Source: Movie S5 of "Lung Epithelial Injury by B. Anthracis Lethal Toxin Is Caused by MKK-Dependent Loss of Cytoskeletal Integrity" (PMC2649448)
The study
The authors treat primary human lung epithelial cells with Bacillus anthracis lethal toxin, a protease that cleaves most MAP kinase kinases (MKKs), and examine barrier function, cytoskeleton and cell movement. Chemical inhibitors of the MKK/MAPK pathways are used for comparison.

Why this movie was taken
It is the triple-inhibitor condition in a set that also has untreated, toxin-treated and single-inhibitor cells. Normal human bronchial epithelial (NHBE) cells on collagen-coated coverslips were incubated for 48 h with U0126 (MKK1/2), SB203580 (p38) and JNKII (JNK) together, then washed and given medium with growth factors all around just before imaging. Single panel, grayscale, described as bright field, 20x objective; no fluorescent marker. One image every 30 s for 40 min (81 frames); the printed counter runs from 00 to 40, matching minutes. Scale bar 20 µm.

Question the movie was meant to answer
How do the shape, edge activity and position of a cell behave over time when the three pathways are inhibited together, for comparison with the other conditions?

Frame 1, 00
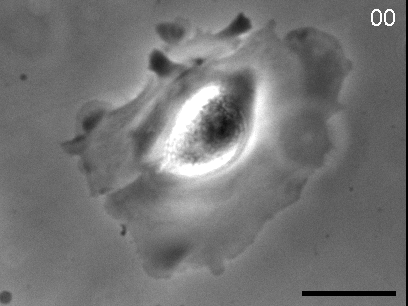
This is a single human bronchial epithelial cell, without neighbours in contact, spread on collagen through integrin adhesions. Such a cell normally moves by polymerising actin into a thin lamellipodium at one side, anchoring it with new adhesions, then using myosin II to pull the body forward and release the rear. In other cells, ERK, p38 and JNK tune these steps, through targets such as the WAVE complex, myosin light chain kinase, HSP27 and paxillin. The experiment asks how edge activity and net movement fare after 48 h with all three pathways inhibited. Growth factors surround the cell evenly, so any polarity must come from the cell itself. The inhibitors were washed off just before imaging, so some signalling could be recovering.

The cell is well spread, about 60 µm across, with a thick, granular central body whose strong phase-type halo marks its height. Thin lamella surrounds this body on all sides, without one clear front. Dark, probably thicker patches at several separate margins may be ruffles or folded lamella. Along one flank the edge curves inward between dark knobs, suggesting tension between anchored points, possibly retraction sites. Adhesion and spreading clearly persist; whether these edges are active needs later frames.

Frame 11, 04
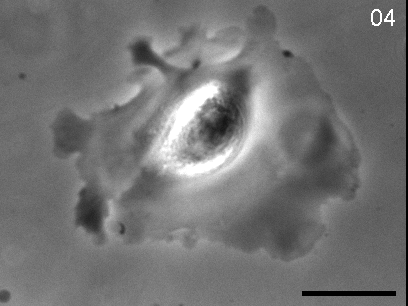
The cell's edges are very active, but in separate patches that do not add up to one front. From about 00.5 min, a narrow strip at the lower half of the side margin starts to push out. It widens into a broad lamellipodium that gains roughly 8–10 µm by 04, about 2–3 µm/min, a rate consistent with Arp2/3-driven actin assembly, and its front is becoming ragged. Over the same minutes, the adjoining upper lobe darkens, folds back and shrinks to a small knob, and the bottom lobe withdraws. On the opposite side, a small lobe spreads, then collapses to two dots within about three minutes while others grow next to it. The dark patches are therefore short-lived ruffles and folding lobes, probably lifting where new adhesions fail to hold.

The cell body has barely moved, so protrusion is not yet coupled to translocation. Protrusion machinery clearly works after triple inhibition, although recovery after washout could contribute.

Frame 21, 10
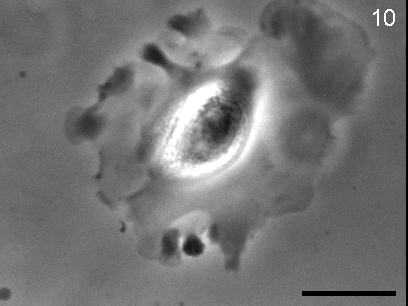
The cell's main lamellipodium is travelling sideways along the margin rather than settling into a front. From about 05 min, a rounded lobe rises at the middle of the side margin and spreads into the neighbouring, previously quiet upper margin. The active zone runs along the edge at roughly 7 µm/min, and the upper margin advances up to about 14 µm by 10. Behind it, the lamellipodium present at 04 collapses to a concave edge by 08, losing up to 9 µm, and the side margin darkens into a knob and falls back. In other cells, protrusions also travel around the perimeter, and have been modelled as Arp2/3 actin that amplifies its own branching and is then shut down after a delay (PMC3914813); a similar cycle probably runs here.

Smaller lobes repeat it. One on the lower flank spreads from 05, darkens by 08 and condenses to a dense dot by 10, while another on the opposite side from the main lobe collapses to small remnants. New adhesions probably mature too rarely to hold them. The stalked knob persists, perhaps a firmer anchor. The body still stays put, so opposing protrusions yield no net movement.

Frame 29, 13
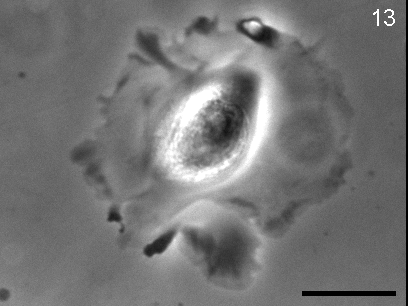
The cell abandons its largest lamellipodium, showing that even broad protrusions fail to become a stable front. From about 11 min the upper lobe darkens and folds back, condensing by 13 into a dense ridge around a bright centre, possibly a ruffle curling over medium; short spikes at the withdrawn margin may be retraction fibres. Meanwhile the adjoining side margin re-advances roughly 5 µm, then roughens, so this edge has resumed protrusion rather than simply being left behind.

The lower flank repeats the cycle faster. Its dense dot disappears by 11, one neighbouring lobe fans out and then collapses to a rod by 13, and the tapered lobe beside it rebuilds as a broad fan. Actin assembly therefore restarts locally within a minute or two, while weak anchorage or rearward contraction probably ends each attempt. The body, still until now, has shifted about 1 µm toward this lower flank, close to the limit of what can be judged.

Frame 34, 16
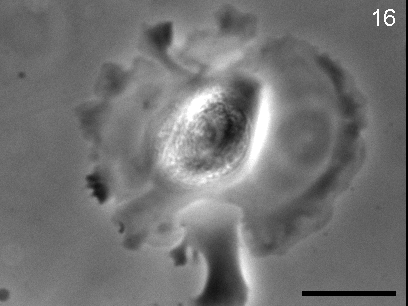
The cell now builds its two largest protrusions at once, in different directions, so it still has no single front. From about 13.5 min, the ragged side margin reorganises into one continuous lamellipodium along that whole side, advancing roughly 3–4 µm by 16. The dense band just behind its thin rim is probably thickened ruffle or actin carried rearward while assembly continues at the tip.

The lower fan does not collapse like earlier lobes. It narrows into a stalk with smooth concave sides and lengthens past the field edge by about 15, so its tip can no longer be judged. That shape suggests an anchored, advancing tip with the sides under tension.

Elsewhere cycling continues: the folded upper ridge shrinks to a dot and is absorbed, the lower rod retracts as thin lamella spreads beside it, and an opposite lobe fans out by 15, then crumples by 16. The body's halo thins along its lower flank, perhaps from slight flattening, but its position barely changes.

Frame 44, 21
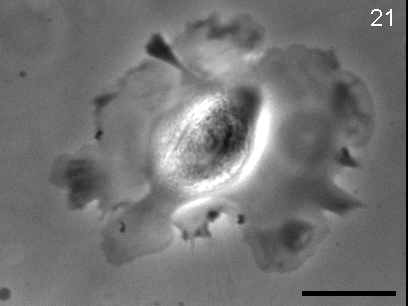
The cell loses both of its largest protrusions by rapid recoil, which suggests they were under tension and that their grip on collagen failed. The lower stalk snaps from the field edge to a square stub within about 30 s near 17 min, about 10 µm, far faster than any protrusion here. By 18 it is a small dense remnant under the body, and fine lines left outside the margin are probably retraction fibres. This supports the earlier idea of tension, but the anchorage was only temporary.

The broad side lamellipodium splits: its upper part withdraws by 18 while its middle grows into a lobe reaching the field edge by 20. That lobe then collapses to a dark triangle by 21, as new lamella fans out on either side. Smaller lobes opposite repeat the cycle, and the stalked knob persists. Between 16 and 21 the body creeps about 1.5 µm toward the lower flank, at much the same pace before and after the stalk lets go. The stalk was therefore probably not its main source of pull, and other adhesions must carry the load.

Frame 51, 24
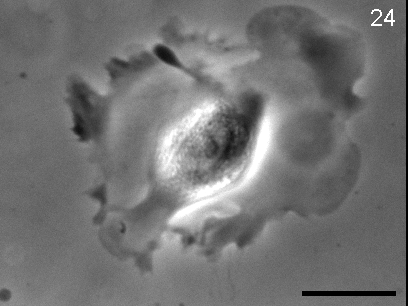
The cell keeps redistributing protrusion around its margin: new lamella spreads quickly where earlier lobes have failed, while others are withdrawn. The lower-flank fan peaks near 22 min, turns ragged and dense, then recedes about 10 µm by 24. Beside it, the side margin that had collapsed to a triangle refills from about 22.5 with a smooth lamellipodium gaining some 7 µm. The upper side margin advances up to about 9 µm at roughly 3 µm/min as protrusion again sweeps upward along this side, its dense inner band probably ruffled or thickened actin network.

On the opposite flank, a lobe darkens and regresses while its upper neighbour spreads, carrying the active zone about 15 µm along the edge by 24. This supports travelling cycles of assembly and withdrawal, though imaging cannot identify their regulator. The stalked knob shortens and rounds, so its anchor may be slipping. Protrusion now favours one side, yet the body creeps only about 1 µm, and toward the lower flank rather than that side, so a lasting front is not established.

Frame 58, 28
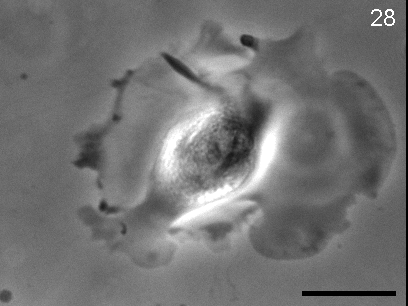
The cell swaps one set of protrusions for another on its broadly spreading side, so the region keeps protruding although no single lamellipodium lasts. The upper lamellipodium gathers into dark folds by 26, then falls back into a concave margin with a small knob by 28. As it fails, the notched side margin below fills in, advancing roughly 8 µm, and from there protrusion spreads along the edge both upward and downward.

The lower fan draws into a dense, pointed spike around 25, then recoils about 10 µm within a minute to a knob that fades into the cell. Its concave sides again suggest tension followed by loss of adhesion. A smooth lamellipodium beside it then gains 8–9 µm, at 3–4 µm/min; released membrane or actin may help supply it, but this is a guess.

On the opposite flank, the upper lobe condenses to a dot and a new lobe starts separately lower down, so this is a fresh site rather than the same wave turning back. The stalked knob thins to a spindle: its tip holds its place as the body recedes, consistent with stretching. The body creeps about 1 µm, mainly toward the lower flank and hardly toward the spreading side.

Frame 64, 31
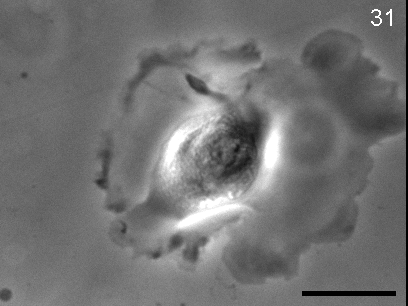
The cell is starting to look polarised: its broadly spreading side keeps protruding while parts of the opposite flank withdraw by up to 4–5 µm, condensing into a ragged, folded rim with little new lamella. This is the clearest front–rear difference so far. The body, however, moves about 1.5 µm mainly toward the lower flank, across the apparent front–rear axis, so traction from the spreading side probably remains weakly coupled to it.

The spreading side still has no single front. Its upper lamellipodium reaches the field edge by 29, then sends a rounded lobe roughly 8 µm upward while its lower part recedes, leaving a dense point between them. The lower lamellipodium advances about 5 µm and also spreads sideways under the body, where a small serrated lobe folds into dark knobs.

The spindle from the stalked knob finally loses the margin: its tip draws in about 7 µm over two to three minutes, in the direction the body is moving. That steady shortening, slower than the earlier recoils, suggests contraction or gradual release of a trailing anchor rather than a snap, while the margin persists outside it as a folded ridge.

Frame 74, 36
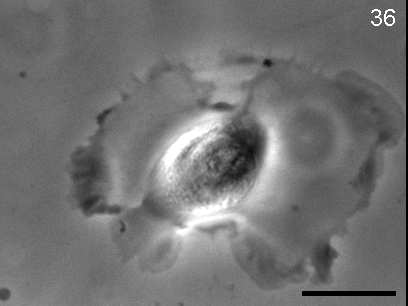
The cell loses the front–rear difference that was emerging at 31, because the withdrawn flank starts protruding again. A lobe spreads from its upper corner by 33, then darkens and condenses to a small knob, while activity shifts down the edge. There a broad, dense lamellipodium carries the margin roughly 5 µm beyond its position at 31. The polarity noted earlier was therefore transient, probably one phase of these travelling cycles.

On the formerly favoured side, the lamellipodium at the field edge pulls back to a spiky knob by 32. The lobe above it drifts along the margin until 33, then collapses to a dense dot by 36; fine spikes on the withdrawn edge may be retraction fibres. New lamella refills the gap by about 10 µm in about three minutes, so assembly remains vigorous.

Underneath, the serrated lobe withdraws by 34, leaving a concave edge, possibly under tension, and new lobes spread at both ends of it by 36. The spindle is drawn against the body. The body keeps creeping toward the lower flank, about 2 µm since 31, though no stable front leads it there; its thinner side halo suggests some flattening.

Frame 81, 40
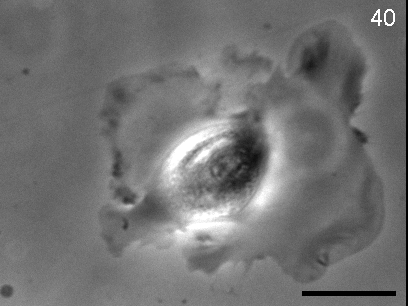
The cell ends the movie still cycling its edges without a lasting front. On the flank that had just re-protruded, the dense lamellipodium condenses into folded clumps by 37, then falls back about 7 µm by 40. As it fails, a fresh ruffle squares out the upper corner by several micrometres and a small lobe spreads below, so activity restarts at new sites rather than visibly turning back along the edge.

On the opposite side, protrusion again sweeps upward, ending in a rounded, ruffled lobe about 10 µm above the margin of 36. The margin beside it narrows to a tapered point, which recoils in the last half minute or so, again consistent with tension and failing adhesion. Lower down, a spike shrinks to a dot by 37 and vanishes; a broad, smooth lamellipodium then gains roughly 6 µm there.

Allowing for field drift, the body shifts another 2 µm toward the lower flank, about 0.5 µm/min. The cell is therefore not immobile: its body creeps steadily in one direction while vigorous protrusion after triple inhibition fails to build a front. Whether inhibition causes this needs the untreated cells, and recovery after washout remains possible.

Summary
This lone bronchial epithelial cell remains spread on collagen and drives its margin outward at about 2–4 µm/min, consistent with Arp2/3-driven actin assembly. From 00 to 10 min, lamellipodia arise at separate sites and travel along the edge. By 13 the largest has folded back. Two broad protrusions coexist at 16. The lower one, narrowed to a stalk, recoils near 17, as though tension had overcome its grip on collagen. New lamella repeatedly refills such gaps (21–28). A front–rear difference appears near 31, but the withdrawn flank protrudes again by 36, and cycling continues to 40.

The cell body hardly moves until about 11, then creeps steadily toward the lower flank, reaching about 11 µm relative to fixed debris by 40, with only about 2 µm sideways. The outline shifts by a similar amount but more obliquely, roughly 6 µm the same way and 7 µm toward the broadly spreading side. The cell is slow, not stationary.

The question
Under triple inhibition this cell keeps changing shape: frames 00, 13, 21, 31 and 40 each show a different set of lobes, folds and gaps around a persistent spread lamella. Edge activity is vigorous but no front lasts; 31 shows the clearest asymmetry, which 36 reverses. Position changes slowly: the body averages 0.3 µm/min overall and 0.4 after it starts, roughly a seventh of protrusion speed.

The companion movies suggest that polarity, rather than net distance, separates the conditions. The untreated cell in S3 keeps a continuous, finely toothed margin, then opens one concave rear behind one convex front from about 24; its body nets only some 8 µm, mostly in the last 10 min. The untreated cell in S1 also keeps one broad lamella and later forms one front. The toxin-treated cell in S4 instead shows scattered dark lobes that spread and fold, as here; the U0126 cell (S6) and the JNK-inhibited cell (S8) also show ruffling at several sites. Reviews of toxin-treated lung epithelium likewise describe many active protrusions without a leading edge (PMC3317109) and impaired polarisation and motility (PMC3202839). These are single cells, signalling may have recovered after washout, and cause is not proved.

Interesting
1. Protrusion travels along the margin. On the spreading side it sweeps upward repeatedly (05–10, 20–27, 26–34, 34–40), at about 5–8 µm/min along the edge, and downward as well at 25–31; waves seem to diverge from the middle of that side rather than turn back. This could mean excitable actin assembly persists without stable polarity. Pattern: sure; mechanism: unsure. Test with a Rac activity or Arp2/3 reporter, and CK-666.

2. Protrusions narrow into concave-sided stalks, then recoil (17, about 26, 40), leaving fine lines at 21 that resemble retraction fibres. Adhesions may mature too rarely to resist contraction. Recoil: sure; cause: moderately unsure. Test with labelled paxillin and traction force microscopy, with and without blebbistatin.

3. The body creeps persistently one way although no front leads it, and the stalked knob on its trailing side stretches, then is drawn in (24–36). The body also becomes rounder and its halo thins (00 versus 40). Uneven pulling may reposition the body inside the cell, and it may flatten. Displacement: sure; explanation: a guess. Test by tracking nucleus, centrosome and substrate beads together, with confocal height measurements and microtubule or myosin perturbation.

